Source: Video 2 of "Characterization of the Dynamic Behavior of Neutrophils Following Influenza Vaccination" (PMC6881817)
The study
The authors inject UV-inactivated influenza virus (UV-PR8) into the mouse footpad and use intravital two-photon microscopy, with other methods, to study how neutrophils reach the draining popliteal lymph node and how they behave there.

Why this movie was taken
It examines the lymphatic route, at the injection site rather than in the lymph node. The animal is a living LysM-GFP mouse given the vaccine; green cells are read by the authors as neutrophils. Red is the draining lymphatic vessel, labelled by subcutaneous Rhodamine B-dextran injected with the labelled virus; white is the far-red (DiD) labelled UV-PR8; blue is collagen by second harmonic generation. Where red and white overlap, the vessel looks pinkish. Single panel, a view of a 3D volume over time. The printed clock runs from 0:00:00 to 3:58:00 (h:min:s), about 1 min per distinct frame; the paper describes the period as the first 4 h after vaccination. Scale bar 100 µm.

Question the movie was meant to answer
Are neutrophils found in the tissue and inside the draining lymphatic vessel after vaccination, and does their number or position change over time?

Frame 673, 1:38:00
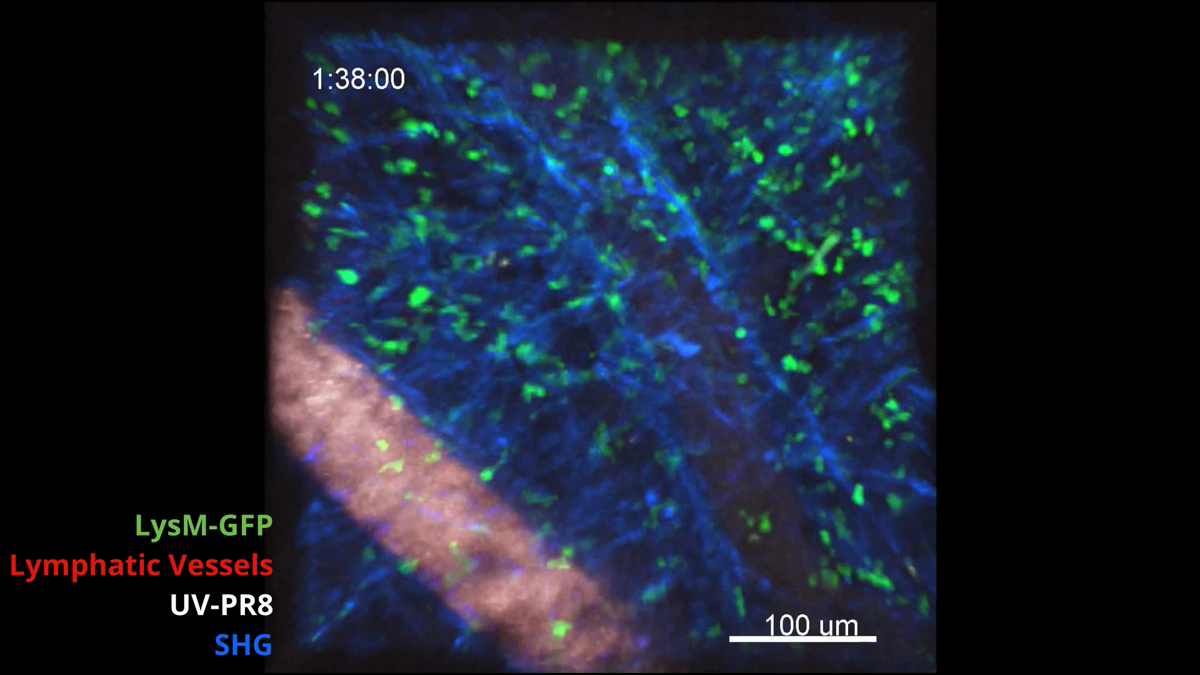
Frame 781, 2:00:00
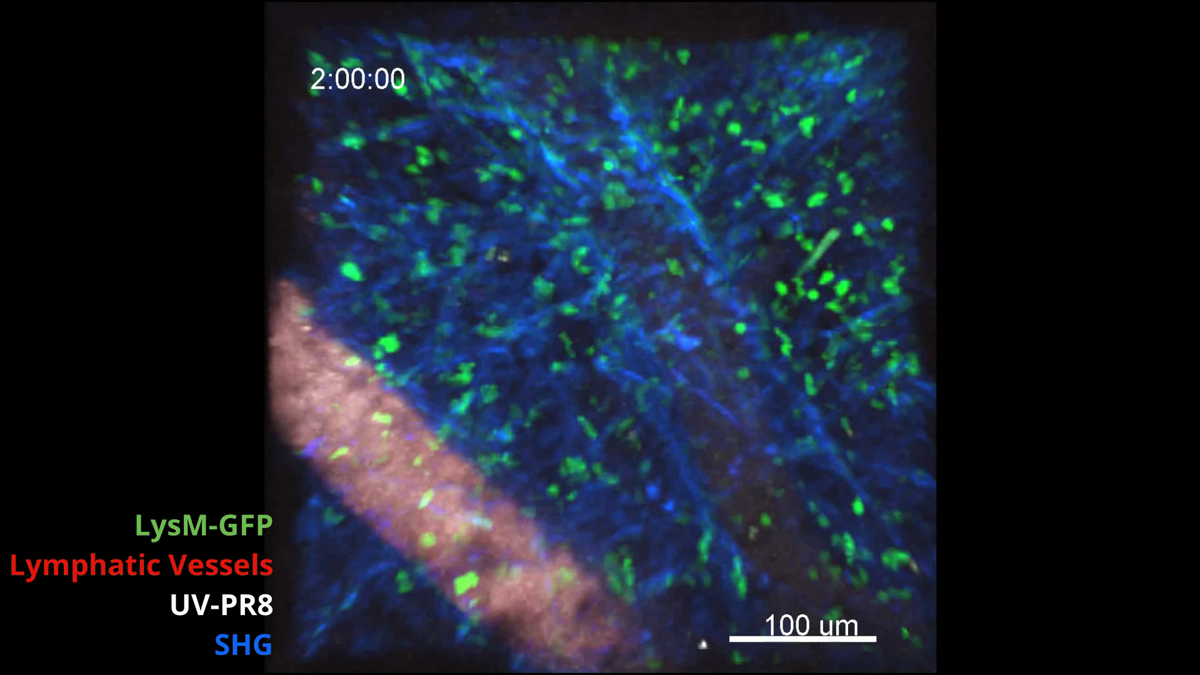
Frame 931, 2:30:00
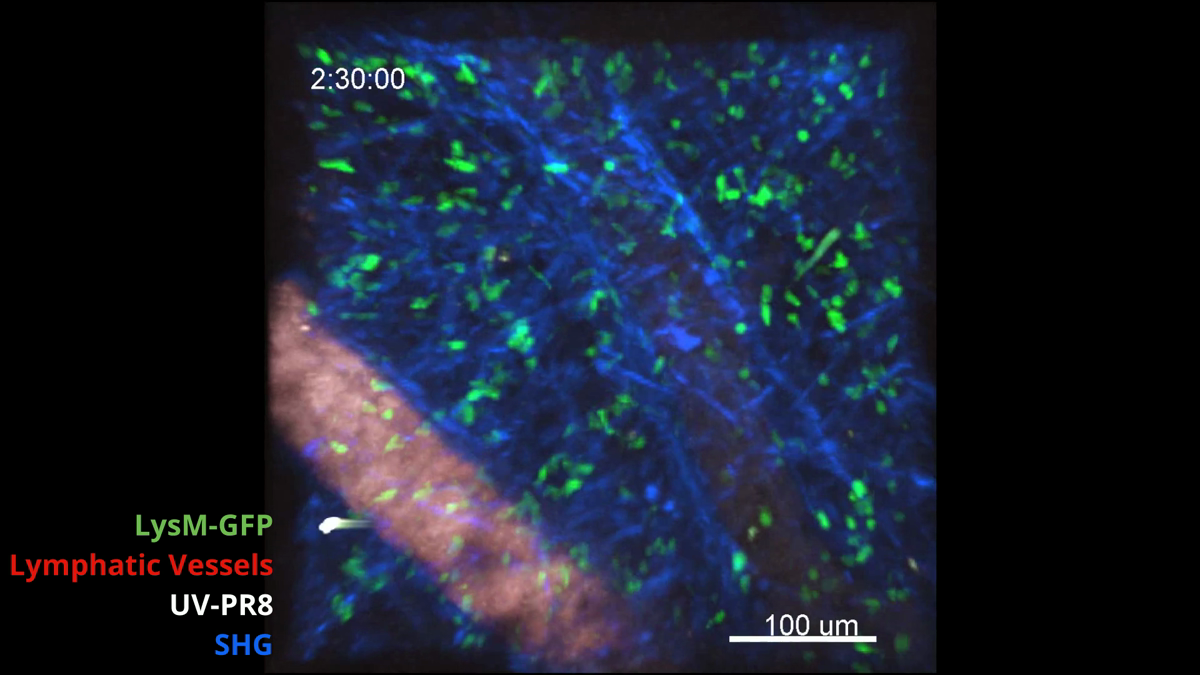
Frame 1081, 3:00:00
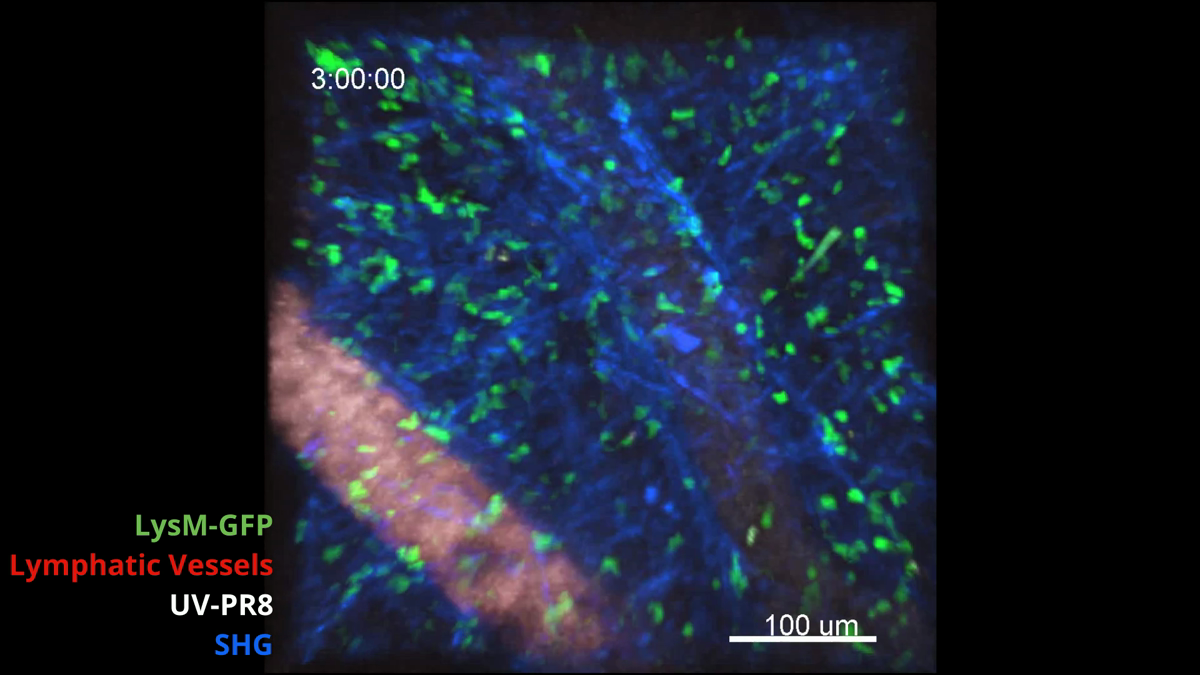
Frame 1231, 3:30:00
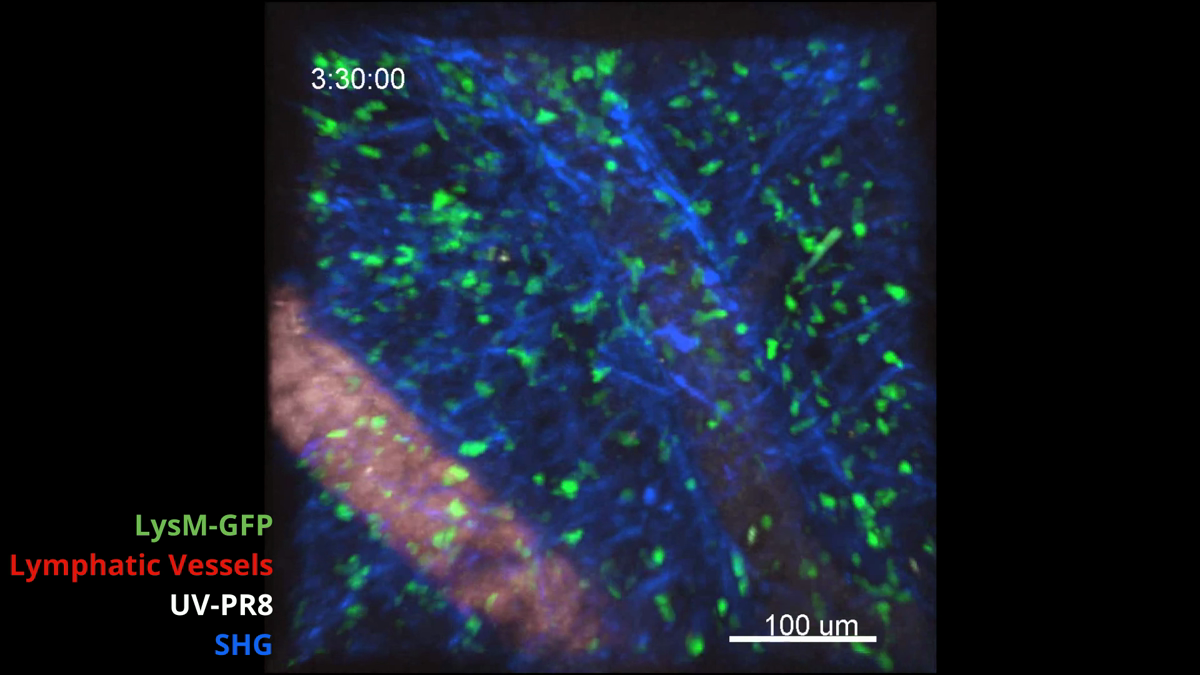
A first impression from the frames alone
The zone of cell association appears first at one end of the vessel and later shifts toward the middle and opposite end. Seen: at 1:15-1:21 most cells over the vessel lie near the end closest to the second channel, with only isolated cells elsewhere. By 1:35-1:42 they also occupy the middle and opposite half, and at 3:17-3:30 the densest patch is in the middle and opposite half while the first end is sparse. Inference: entry at one end followed by crawling along the wall, possibly biased by flow or a chemokine gradient, would produce this. Arrival of separate cells from adjacent matrix would too. Lymph flow direction is not shown. In inflamed mouse muscle, neutrophils crawl along lymphatic endothelium after entry [PMC5347029].

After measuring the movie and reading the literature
Cells appear over one vessel stretch slightly first
After vaccination, green immune cells appear over one part of a lymph vessel minutes before the rest (15 of the first 19 short tracks), and then cells build up along the whole visible length, with no sign that the group travels along it.

Do neutrophils reach a draining lymphatic at one end and move along it? Three tests the claim needs cannot be run here: depth, lymph-flow direction, and tracking of cells faster than 12 um/min.

I removed drift, straightened the vessel and counted green cells along its axis each minute. The early lead is real but small. Of the first 19 short tracks over the vessel (0:55-1:24), 15 lie in the lower-right half and 11 in one 48-um stretch; afterwards the split is 209 of 399 (p=0.03). Detection is uneven, however. Dim synthetic cells are found far more often toward the lower right. Using only cells bright enough to be found everywhere, the lead over two other segments is 2-5 min, and over the remaining two 11-23 min. After local-contrast normalisation 82-85% of early detections are still lower-right, and the lead is visible in raw green.

By 1:36 cells are spread along the vessel. Neither all-cell nor contrast-normalised counts show a progressive later shift. Absolute bright cells do look shifted toward the middle and upper left by 3:10-3:34 (lower-right bin 8 of 232), which is what the reader saw. But that end of the vessel dims more than the rest, and normalised counts there show a dip followed by recovery.

Crawling from one end is not supported. Segment onsets do not form a sweep. Early vessel tracks have no detectable axial drift (-0.09 um/min, CI -0.58 to 0.41, n=26). Later bias is weak and not separable from neighbouring matrix; the same linker recovers imposed drift of 0.5-3 um/min. The alternative, arrival from adjacent matrix, is only partly seen: 3 of 19 early tracks crossed an edge and 12 first appeared inside the outline, as arrival in depth, broken tracks or lumen delivery would give.

Overlap in a projection is not entry. The authors' 3D luminal density (Fig 1J) stays near one step unit until 135 min after vaccination, about 1:45 on the clock if the 30-min offset holds, while about 13 cells overlie the vessel. Early cells are therefore probably mostly outside the lumen; this is inference, and one Fig 1I panel does not fit the offset.

The paper plots the overall rise, not position. The nearest known result is luminal crawling with flow bias in muscle (PMC5347029). What remains is a lead of minutes in one vessel, unrepeated: ordinary.

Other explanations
(1) Entry or delivery at one end, then crawling or flow along the vessel: about 15%. For: bin 4 leads; 12 of 19 early tracks first appear inside the outline; a weak upper-left bias at 1:50-2:40 (-0.42 um/min, CI -0.78 to -0.08); bright cells shift up-left; such crawling is known (PMC5347029). Against: bias is too slow, not separable from matrix (difference CI -0.68 to 0.12), onset unordered. Fast cells would be missed.

(2) A favoured entry or gathering site at bin 4: about 10%. For: 11 of 19 first tracks lie there. Against: the share evens out by about 1:36; Fig 1J suggests few early cells are luminal.

(3) Uneven sensitivity and dimming produce most of the lead and the late change: about 15%. For: spike-in and dimming results; the lead over bins 2 and 5 shrinks to 2-5 min for bright cells. Against: the lead survives contrast normalisation (82-85%) and is visible by eye in raw green.

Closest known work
Nearest: PMC5347029 (opened passages): neutrophils enter lymphatics of inflamed mouse cremaster and crawl on the luminal wall, 64-68% with lymph flow at 4-6 um/min. Same: LysM-GFP cells and a lymphatic in inflamed tissue. Differs: lumen verified in 3D, flow direction known, bias shown; here bias is not separable from matrix.
PMC4479041 (opened passages): neutrophils crawl in ear-skin lymphatics after S. aureus at 13 um/min, often reversing. Differs: bacteria, ear, lumen verified.
PMC8393351 (review, opened passages): entry and crawling summarised; no axial front in the passages read.
PMC11294460, PMC6440485 (abstract openings only): preferred dendritic-cell crossing sites; arrest of dendritic and T cells in capillaries; different cells.
Left as new: only that one vessel stretch leads, in one movie.

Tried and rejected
Directed axial drift: two link limits, matrix comparison, synthetic control; not separable from matrix. Progressive shift after 1:36: absent in all-cell and contrast-normalised counts, apparent only in absolute bright cells, where lower-right dimming biases it. Sensitivity as the whole cause of the lead: spike-in, brightness cuts, normalisation; it shortens the lead, does not remove it. Matrix density beside the leading stretch as cause: not supported, and collagen contaminates that count. Flow direction from white spots: unreadable at 1-min sampling. My first draft's '10-20 min lead' was too firm and is narrowed to about 2-20 min, by brightness cut and bin. A check gave no output and a check stopped partway; counts were redone in checks.

